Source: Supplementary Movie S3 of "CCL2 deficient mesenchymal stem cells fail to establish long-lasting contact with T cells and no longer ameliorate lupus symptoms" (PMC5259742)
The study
The authors study how MSCs act on T cells from lupus-prone MRL.Fas lpr mice, using time-lapse imaging of the two cell types in culture, and test the role of chemokines, including CCL2.

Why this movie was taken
It belongs to the migration assays. Unstained MSCs were seeded in the left chamber of a culture-insert dish and T cells purified from MRL.Fas lpr spleens in the right chamber; after 3 h of preincubation the insert was removed. According to the text, the MSCs here are from bone marrow of Ccl2-/- mice (C57BL/6 background) and the T cells are not drug-treated; the caption and frames do not state the condition, so this rests on the movie number. Single greyscale transmitted-light panel without fluorescent markers, 10x objective, one image every 2 min for 6 h, with a printed clock. The yellow scale bar's length is not stated.

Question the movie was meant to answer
How do the T cells move, and where do they go over time, when the MSCs opposite them lack Ccl2?

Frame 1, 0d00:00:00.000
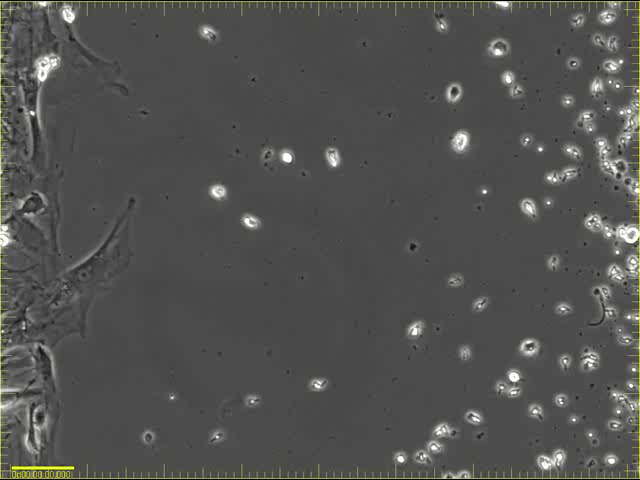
Two cell populations face each other across a cell-poor gap left by the insert, and the experiment asks whether the T cells cross it toward MSCs that, going by the movie number, cannot make CCL2. The MSCs are anchored stromal cells that crawl slowly on adhesions. They lie flat and overlapping along their margin, and one extends a broad, thin, pointed sheet into the gap. The T cells, from lupus-prone spleen, are small and thick enough to refract brightly in transmitted light, and they crowd the opposite side.

In other work, MSCs suppress T cells largely over short distances, through factors such as nitric oxide in mice, so chemokines that draw T cells close matter. CCL2 attracts cells carrying CCR2, which includes some activated and memory T cells. Without it, directed migration should weaken, although other MSC chemokines could still act and T cells also wander randomly.

At time zero, T-cell density falls from the seeded side into the gap, with about ten cells already well inside, probably displaced when the insert was lifted or early migrants. Many are elongated or carry a short tail, a shape that suggests motile polarity; the round ones may be resting or dying. A single frame cannot show movement or direction, so this distribution is the baseline.

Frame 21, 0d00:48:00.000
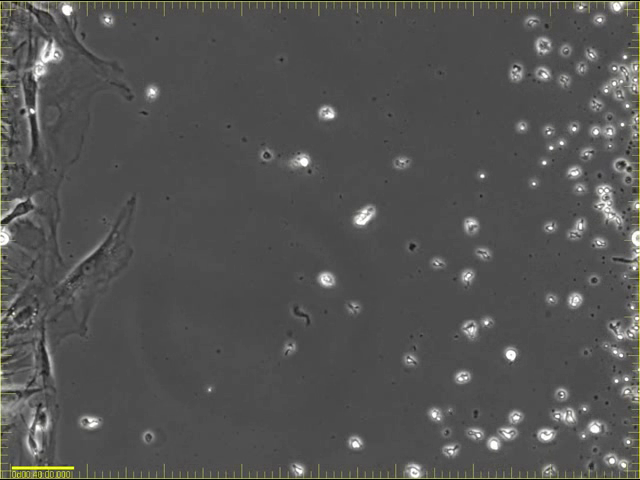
The T cells are crawling actively, but so far their paths share no common direction. Two of those already in the gap move toward the MSCs: one stops just short of the upper stromal extension, and the other travels more than ten cell lengths to near the lower margin. At least three others move back toward the T-cell side, and another thick cell enters from that side. Neighbours that barely shift argue against bulk flow. Such fast, weakly adherent crawling probably reflects amoeboid motility driven by actin protrusion and myosin contraction. The divergent paths fit random wandering, as expected without a strong gradient, but without a comparison they cannot be attributed to missing CCL2.

Round shape turns out to mean different things. One cell that travelled far looked round at the start, but another round, bright cell in the upper gap breaks up about halfway through: it bulges, then shrinks to a compact refractile core beside a pale remnant and stays put, probably dying.

The MSCs stay anchored. The pointed sheet holds its position, while the upper MSC spreads a thin lamella along the margin, showing how much slower adhesion-dependent stromal movement is.

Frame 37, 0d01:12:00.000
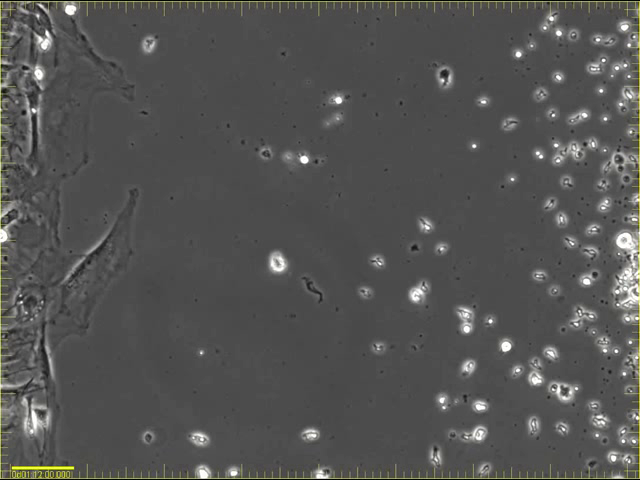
The T cells reach the MSC margin, but these early contacts do not hold them. The cell that had stopped near the upper stromal extension touches its tip, so that stop was only a pause. It then crawls up along the extension and off into the gap. Near the lower margin, another T cell reaches the MSC edge, lingers briefly, turns and crawls back out by several cell lengths. Probably neither cell formed strong adhesions or received a lasting stop signal. With only two encounters, and no comparison, this cannot be tied to missing CCL2.

In mid-gap the paths still diverge: a large thick cell meanders toward the MSCs, while a neighbour heads back to the T-cell side. The number of T cells deep in the gap barely changes, consistent with exploration rather than steady recruitment.

One rounded cell in the upper gap becomes a compact refractile body beside a pale patch and then stays put, possibly dying. The MSC sheets hold their positions.

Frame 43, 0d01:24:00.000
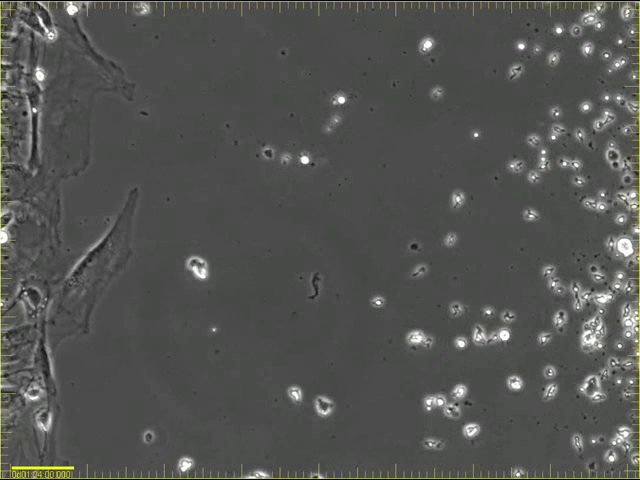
One T cell now shows real persistence. The large thick cell in mid-gap crosses about four of its own lengths almost straight toward the MSCs, covering most of that in the last few minutes while its body bends and becomes lobed, as expected if actin-driven protrusion and rear contraction are cycling. One run could be chemotaxis or a long stretch of random walk.

Its neighbours favour the second reading. In the lower gap, one cell heads back toward the T-cell side, while two others come together and separate within minutes. Several mid-gap cells retreat, and the cell that left the upper MSC extension crawls nearly out of view. There is still no collective advance.

On the T-cell side, a dense cluster loosens and regroups, probably through transient adhesion such as LFA-1 binding ICAM-1. Among the lower MSCs, a long thin refractile spindle, much longer than a T cell, pulls in and rounds up beside a second thick body. This is more likely a stromal cell releasing part of its grip and contracting than a T cell crawling over the layer.

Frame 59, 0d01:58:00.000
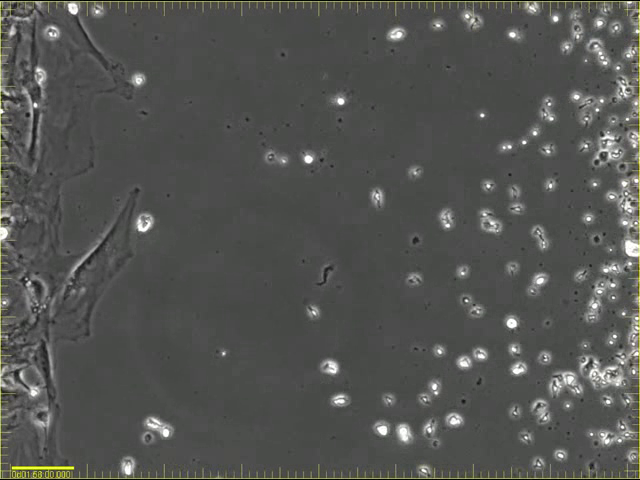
The large mid-gap T cell completes its run to the MSCs and, unlike the earlier visitors, stays. About halfway through the interval it meets the edge of the pointed stromal sheet, steps back slightly, then remains beside it, shifting toward the tip. This could be weak adhesion or short-range cues slowing its crawl. Another T cell comes down from near the upper field border to the tip of the upper MSC extension. It is probably the cell that left there earlier, so leaving need not be final.

Several mid-gap cells advance, one with marked reversals, while two in the lower gap retreat. The population therefore spreads modestly toward the MSCs without moving as a front, which random wandering down a density gradient could explain, with or without CCL2.

On the T-cell side, cells gather into a dense cluster that breaks into smaller groups within minutes, supporting reversible adhesion. The MSC sheets hold their outlines.

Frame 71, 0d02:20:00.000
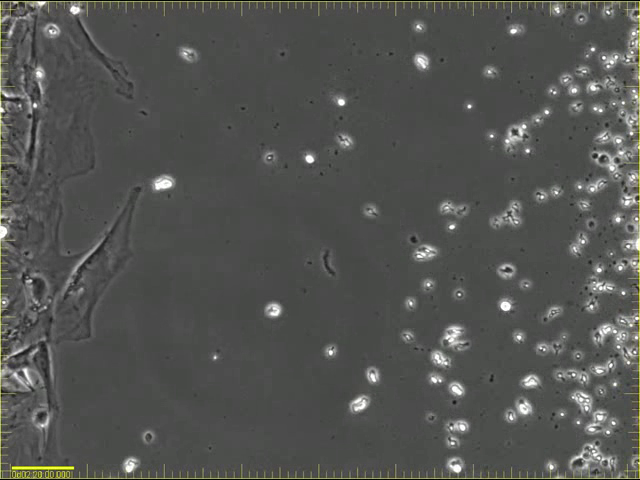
The longest T-cell contact with the MSCs ends, though the cell does not go far. The large T cell touches the edge of the pointed sheet, pauses for several minutes, then crawls along it to the tip and stops within about one body length beyond it. The edge apparently guided it briefly without holding it, consistent with weak adhesion. The cell at the upper extension leaves as well and meanders back toward mid-gap. Near the lower margin, a pair of T cells drops out of view, and one, perhaps the same, reappears. Such repeated release suggests no lasting adhesion, but whether missing CCL2 contributes needs the comparison movie.

In mid-gap, two T cells meet and part within minutes; the thicker one continues toward the MSCs while the thinner one heads back. Another passes a stationary refractile body and turns away.

T cells on their own side link into short chains and clusters that soon break up, supporting reversible T–T adhesion. The pointed stromal sheet stays anchored, though an MSC near the lower margin changes shape.

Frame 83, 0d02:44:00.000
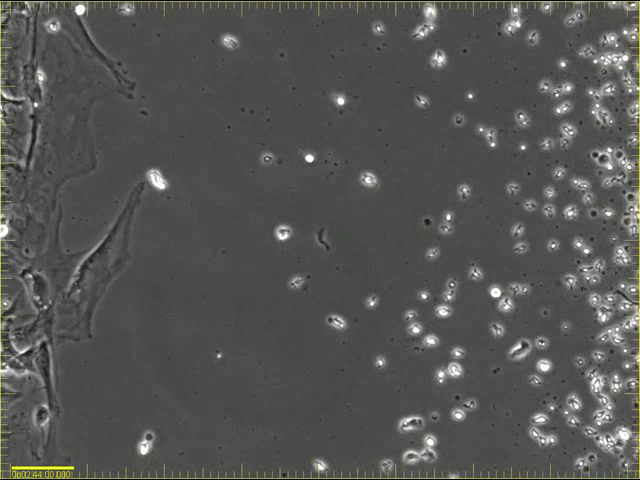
The large T cell remains near the MSCs: it hovers about one body length or less from the tip of the pointed sheet, changing shape, and now lies against the tip again. Weak adhesion, a short-range cue or an intrinsic pause could explain this, and absence of CCL2 evidently does not prevent it.

In mid-gap, one T cell crawls steadily for about four body lengths nearly parallel to the MSC margin, showing that persistence alone does not mean attraction. Its neighbour first advances toward the MSCs, then turns the same way. A loose fragment drifts along that direction too, so weak flow may contribute, though fixed bodies and cells moving otherwise suggest it is not the main driver. Two thick cells diverge, one advancing and one retreating.

Near the lower margin, a T cell settles against a stationary rounded body. On their own side, T cells keep forming brief chains and dispersing, now more evenly into the adjoining gap.

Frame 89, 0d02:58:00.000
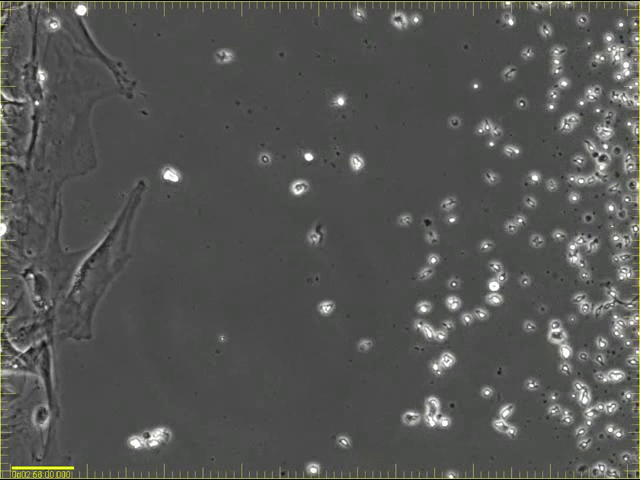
T cells are collecting near the lower MSC margin, probably by sticking to one another more than by binding stroma. The T cell that settled against a stationary rounded body is joined by others arriving past the lower field border, making a compact cluster of at least three bright cells still separated from the MSC sheet. Reversible LFA-1–ICAM-1 adhesion could explain this; whether local MSC cues also slow these cells remains open.

The large T cell near the pointed sheet hovers for most of the interval, then moves over one body length from the tip, so that contact was again temporary.

Mid-gap paths still diverge: one thick cell moves roughly parallel to the MSC margin and slightly away, another edges closer, and one retreats into a group on the T-cell side. On that side, a large cell flattens and rounds again while smaller cells touch it, perhaps an activated lymphoblast or a contaminating myeloid cell. The MSCs stay anchored, and no T-cell front forms.

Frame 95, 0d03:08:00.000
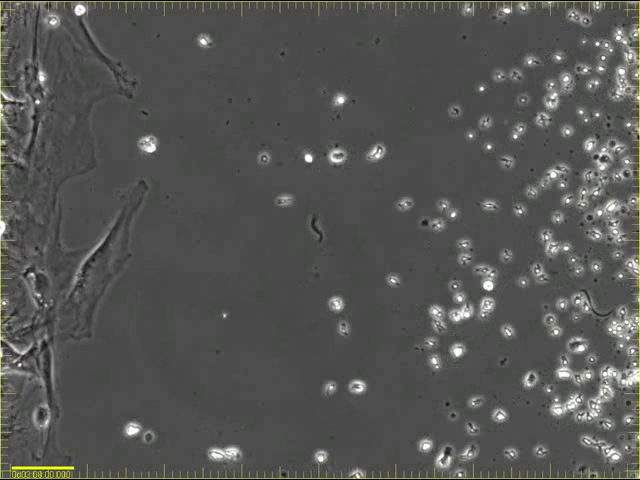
The T-cell cluster near the lower MSC margin comes apart, so the collecting I described last time was brief. One bright cell stays beside the stationary rounded body, while the others move off together toward the T-cell side and end as a touching pair. Their weak, reversible grip on one another and on the body fits cells that bind briefly and keep crawling.

The large T cell leaves the pointed sheet's tip but not the MSC side: it crawls about two body lengths obliquely toward the upper stromal sheet, without touching it. Lingering near MSCs thus does not require continuous contact.

Mid-gap directions remain mixed. One cell detaches from the loose dark fragment that drifts there and advances; a thick neighbour slips past a refractile body and retreats. In the lower gap, one T cell leaves its cluster and advances about three body lengths, while another runs parallel to the margin.

On the T-cell side, a dense cluster assembles and loosens within minutes beside a separate, longer curved fibre. The MSCs stay anchored.

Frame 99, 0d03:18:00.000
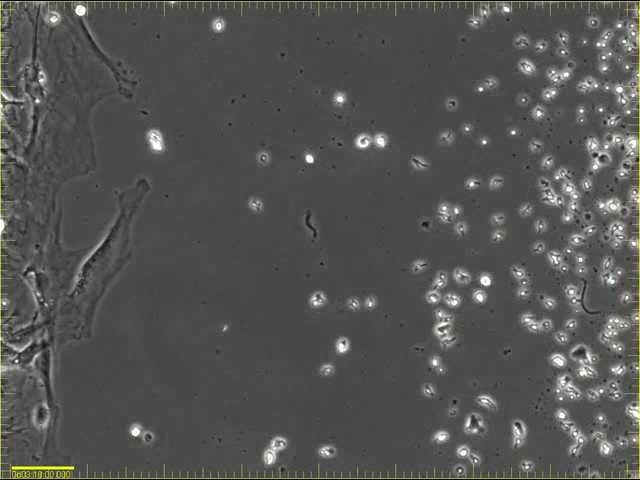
T cells can hold on to each other while still crawling. The touching pair that left the lower MSC margin stays in contact and travels about three body lengths farther toward the T-cell side. This adhesion lasts longer than the brief contacts seen before, though it does not stop migration and leads away from the MSCs. The pair could be a conjugate or, less certainly, recent daughter cells.

The large T cell still hovers near the stromal sheets, stretching and shifting by about a body length without touching them. Its local pause continues, so weak short-range cues or intrinsically slow movement remain possible.

In mid-gap, one thin cell advances about two body lengths, while a thick cell catches up with its neighbour as both retreat, ending in contact. Others move parallel to the margin, so no shared direction emerges.

Among the T cells, at least two large cells flatten with dark centres, possibly activated blasts or myeloid contaminants, as groups regroup around them. The MSCs stay anchored.

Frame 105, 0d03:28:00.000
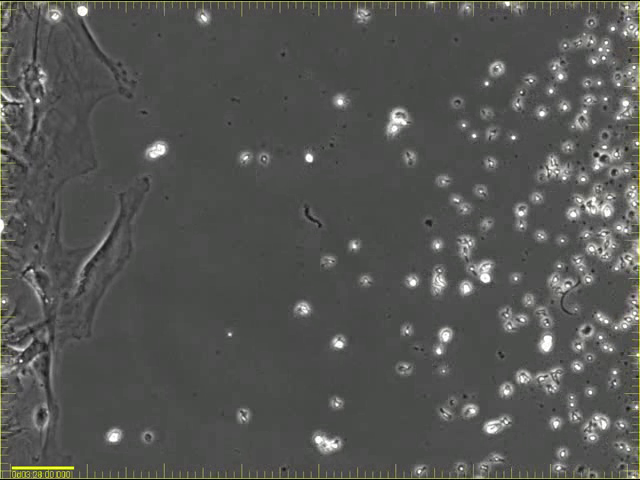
The T cells keep crawling while in contact, so adhesion changes who travels together without setting a common destination. The two thick mid-gap cells that met last time stay joined and retreat about two body lengths further, swivelling as they go. The pair leaving the lower MSC margin also continues toward the T-cell side, where a third cell joins it. Durable pairs formed by meeting favour adhesion; for the lower pair, recent division remains less certain.

The bright cell by the stationary rounded body finally lets go and moves about one to two body lengths toward the MSC sheet, without reaching it. The large T cell still hovers near the upper stroma, changing shape. In mid-gap, one thin cell runs parallel to the margin toward a stationary refractile body, while another seems to advance from the T-cell edge.

On the T-cell side, the large dark-centred cells apparently round up again, so their flattening was transient. The MSCs stay anchored, and no front forms.

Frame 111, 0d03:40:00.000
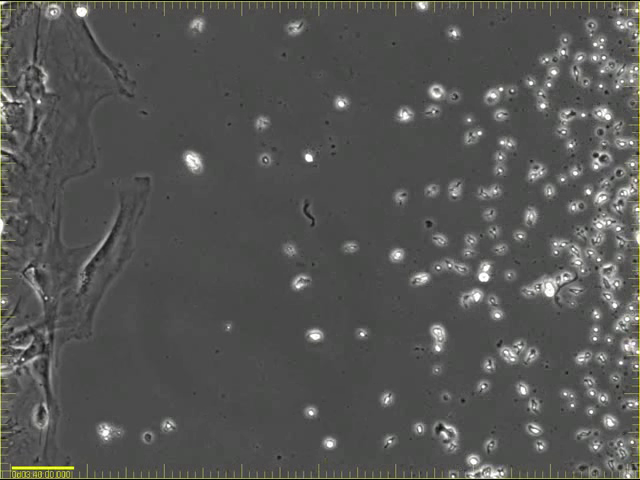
A T cell near the MSCs appears to die. The bright cell that had just left the stationary rounded body stops about two body lengths from the lower stromal margin, bulges, and within minutes is a bright core ringed by small round fragments. Such disassembly is typical of apoptosis in other cells (PMC4490561), but without a marker this stays probable. MSC proximity need not be the cause, since two cells in the middle of the gap broke up in the first hour.

The adhesions that looked durable last time prove reversible. The two thick mid-gap T cells let go of each other: one retreats about two body lengths toward the T-cell side while its partner lingers. The three-cell group near the lower field border also breaks up. The large T cell ends its long pause beside the stroma and crawls steadily back into the gap by about two body lengths.

Others go the opposite way. One near the upper border and one in the lower gap each advance roughly four body lengths toward the MSCs, and several mid-gap cells advance less. With simultaneous retreats, this still fits random spreading.

On the T-cell side, a large bright cell crawls into a cluster at the curved fibre there. The pointed MSC sheet stays anchored but its tip becomes blunter, probably by slow lamellar spreading.

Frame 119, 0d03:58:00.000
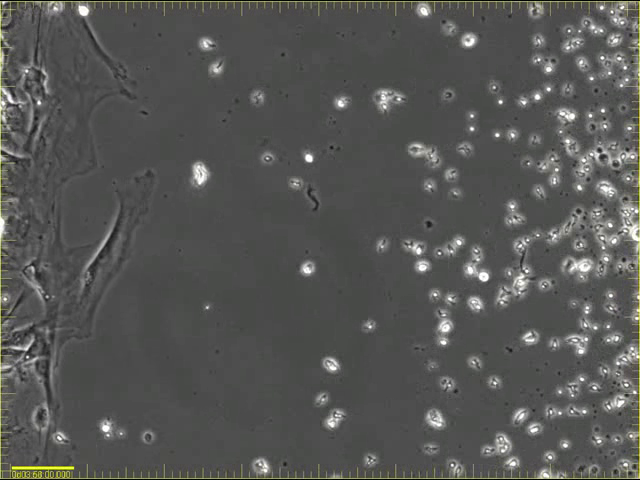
A T cell now crosses the lower gap and reaches the stroma, so these MSCs, presumed to lack CCL2, remain accessible. The cell covers about six or seven body lengths, passing the stationary rounded body and briefly touching the fragmenting cell beyond it before reaching the MSC margin. It neither stops at the dying neighbour nor visibly takes up its fragments. Chemotaxis or a persistent stretch of random walk would both explain the run. The dying cell stays in place, its core becoming more compact with small round fragments beside it.

The large T cell does not continue its retreat. It stalls about two body lengths from the pointed sheet. Near the upper border, one T cell advances about five body lengths toward the MSCs, while a mid-gap cell runs parallel to the margin and others barely shift. Three T cells gather in the upper gap.

On the T-cell side, the curved fibre swings and moves gapward while the large bright cell leaves it. Cells attached to it probably pull or push it, since debris elsewhere barely moves. The MSCs stay anchored, with the pointed sheet's blunt tip narrowing again.

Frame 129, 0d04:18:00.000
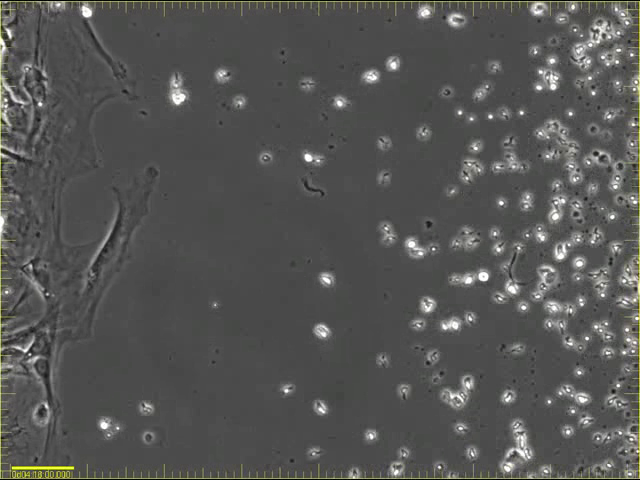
The T cells again use the MSC margin without staying on it. The cell that had just crossed the lower gap lets go of the stroma within minutes, arcs along the margin and then back out, and ends several body lengths away near the stationary bodies. Its long run therefore ended in exploration, with no sign of a lasting stop signal.

The large T cell ends its stall and crawls about three body lengths, roughly parallel to the margin, from the pointed sheet toward the upper stromal extension. A smaller T cell loops in, and the two touch just short of that extension, probably a chance meeting of two motile cells.

In mid-gap, one cell loops out and back to a refractile body, another advances about two body lengths, and a third retreats slightly, so no shared direction appears. The three-cell upper group separates.

On the T-cell side, large cells again flatten with dark centres, supporting a transient, recurring shape change. The MSCs stay anchored.

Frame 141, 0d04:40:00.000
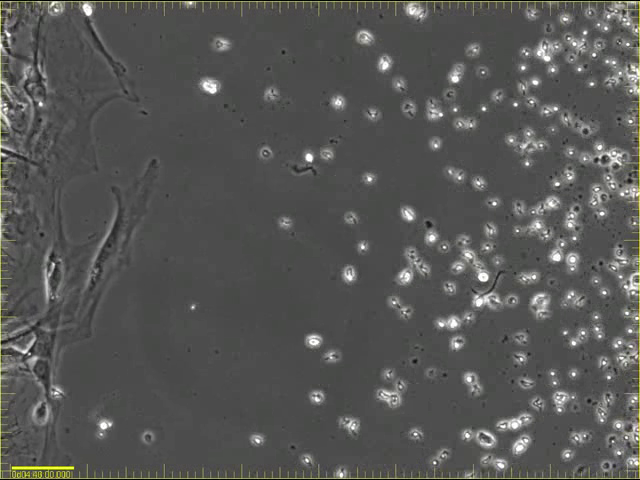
The T cell that had left the lower MSC margin now returns, so release from these stromal cells does not prevent a second contact. It passes the stationary rounded body, crawls over the remains of the fragmented T cell, disturbing the loose pieces, and reaches the MSC edge again by the end. A local cue could favour its return, but so could random searching in a small area.

The large T cell and its small partner part within minutes. The small one heads toward the upper field border and out of view, while the large one barely moves at first, then crawls back into the gap by about two body lengths.

In mid-gap, one T cell leaves the refractile body and advances, and another later arrives there. Nearby thick cells retreat or barely shift, so directions remain mixed. The curved fibre again swings gapward with T cells attached, supporting cell-driven movement.

Behind the anchored pointed sheet, one branched MSC abruptly becomes a thick spindle, probably by releasing adhesions and contracting.

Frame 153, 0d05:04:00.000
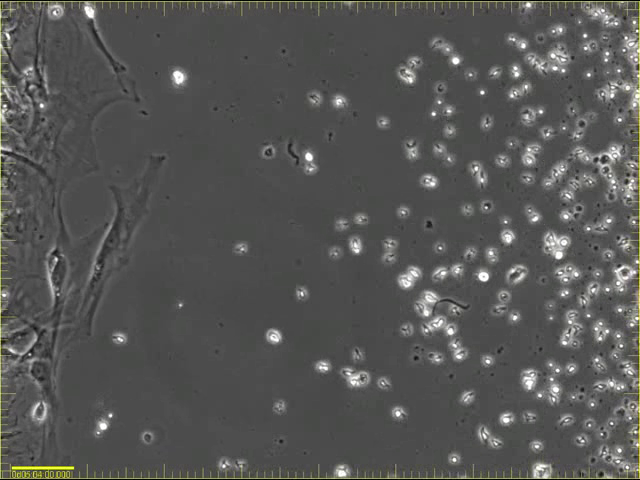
The T cells keep visiting and leaving the stroma, and even the cell that came back to the lower MSC margin is not retained. It crawls on past the edge and over or under the marginal stroma, where it is hard to follow beside a rounded stromal cell. After roughly a quarter of an hour a T cell, probably the same one, emerges, crawls up alongside the margin and ends about four body lengths out in the gap. Even this closest contact brought no lasting arrest.

The large T cell reverses again, advancing about two body lengths toward the stroma before slowing short of it. In mid-gap, one cell first retreats, then turns and advances, while a thick lower cell advances steadily. Two cells in the upper gap meet and leave past the field border. The mixture still fits random spreading.

A T cell loops between two stationary bodies and turns the dark fragment beside them. On the T-cell side, more cells gather around the moving curved fibre, again suggesting traction. A large cell alternately flattens and rounds while crawling, so its dark centre reflects a shape cycle.

The anchored pointed MSC broadens its tip, probably by lamellar spreading.

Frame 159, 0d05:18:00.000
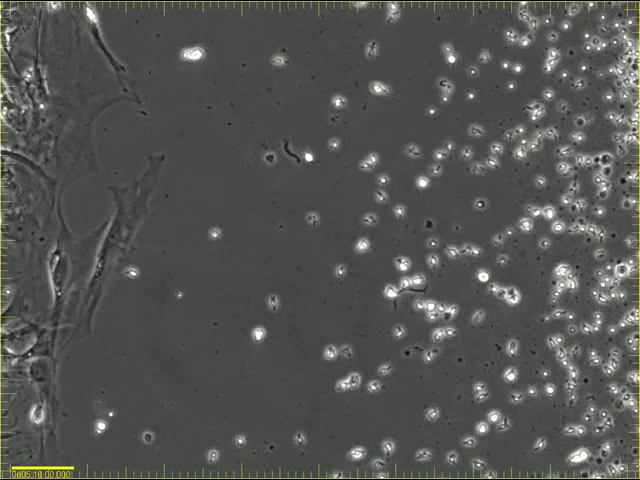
The T cells nearest the MSCs keep searching along the stroma. The cell that had left the lower margin did not head away: it crawls about four to five body lengths, roughly parallel to the margin, and ends close to the flank of the pointed sheet. Weak short-range cues could keep it local, but a random path in a small area would look similar. The large T cell shifts only about one to two body lengths along the upper stroma, then stretches, so its slow, local behaviour continues.

Several mid-gap cells advance together this time, by about two to four body lengths, while one thick cell moves about one and stalls, and a cell in the lower gap retreats slightly. Spreading into emptier space could explain this modest bias, with or without CCL2.

The curved fibre is carried further gapward with T cells clustered along it, again consistent with cell traction. On their own side, clusters open into chains. The MSCs stay anchored, and the pointed tip stops broadening.

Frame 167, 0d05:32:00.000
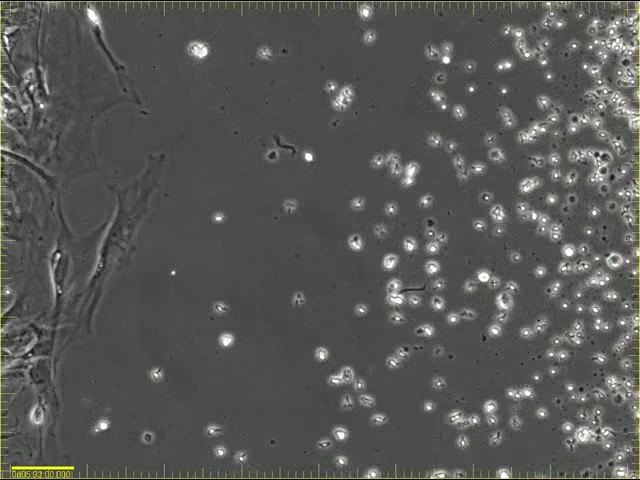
The T cell that ended near the flank of the pointed MSC sheet is not held there. Within a few minutes it crawls about two body lengths out into the gap, then bends and runs about five or six body lengths down roughly parallel to the margin. It stays in the MSC neighbourhood but searches along it, which persistent random crawling explains as well as a weak local cue.

Two mid-gap cells meanwhile advance: a thin one loops sideways first and nets about three body lengths, and the thick one that had stalled nets about two, so its stall was temporary. With a single cell leading far ahead of the others, this remains gradual dispersal, not a front.

The large T cell rounds, stretches and rounds again with almost no net displacement, so shape change alone does not move it. In the upper gap, several T cells converge into a compact cluster, probably through reversible T–T adhesion. The curved fibre swings but stops advancing. The MSCs stay anchored.

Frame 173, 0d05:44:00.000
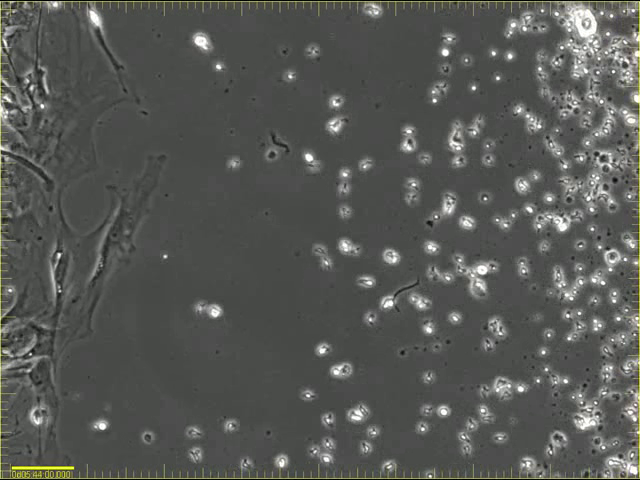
The T cells still explore without advancing on the stroma, and the two nearest the MSCs give up ground. The cell that ran along the lower margin continues that way, then curves back into the gap, ending among other T cells four or more body lengths away. The thin leading mid-gap cell turns and crawls about four body lengths parallel to the margin, drifting slightly outward. These turns fit persistent random crawling with little directional bias.

Encounters remain brief or untested. A thin and a thick cell converge in mid-gap and end in contact, while the compact upper cluster disperses. Another thin cell advances about three body lengths toward the large T cell, which stays put and elongates. One more cell retreats to the refractile body.

On the T-cell side, a much larger refractile body appears at the far edge and moves gapward, possibly a myeloid contaminant or an aggregate carried by T cells. The curved fibre bends and swings, still attached to cells. The MSCs stay anchored.

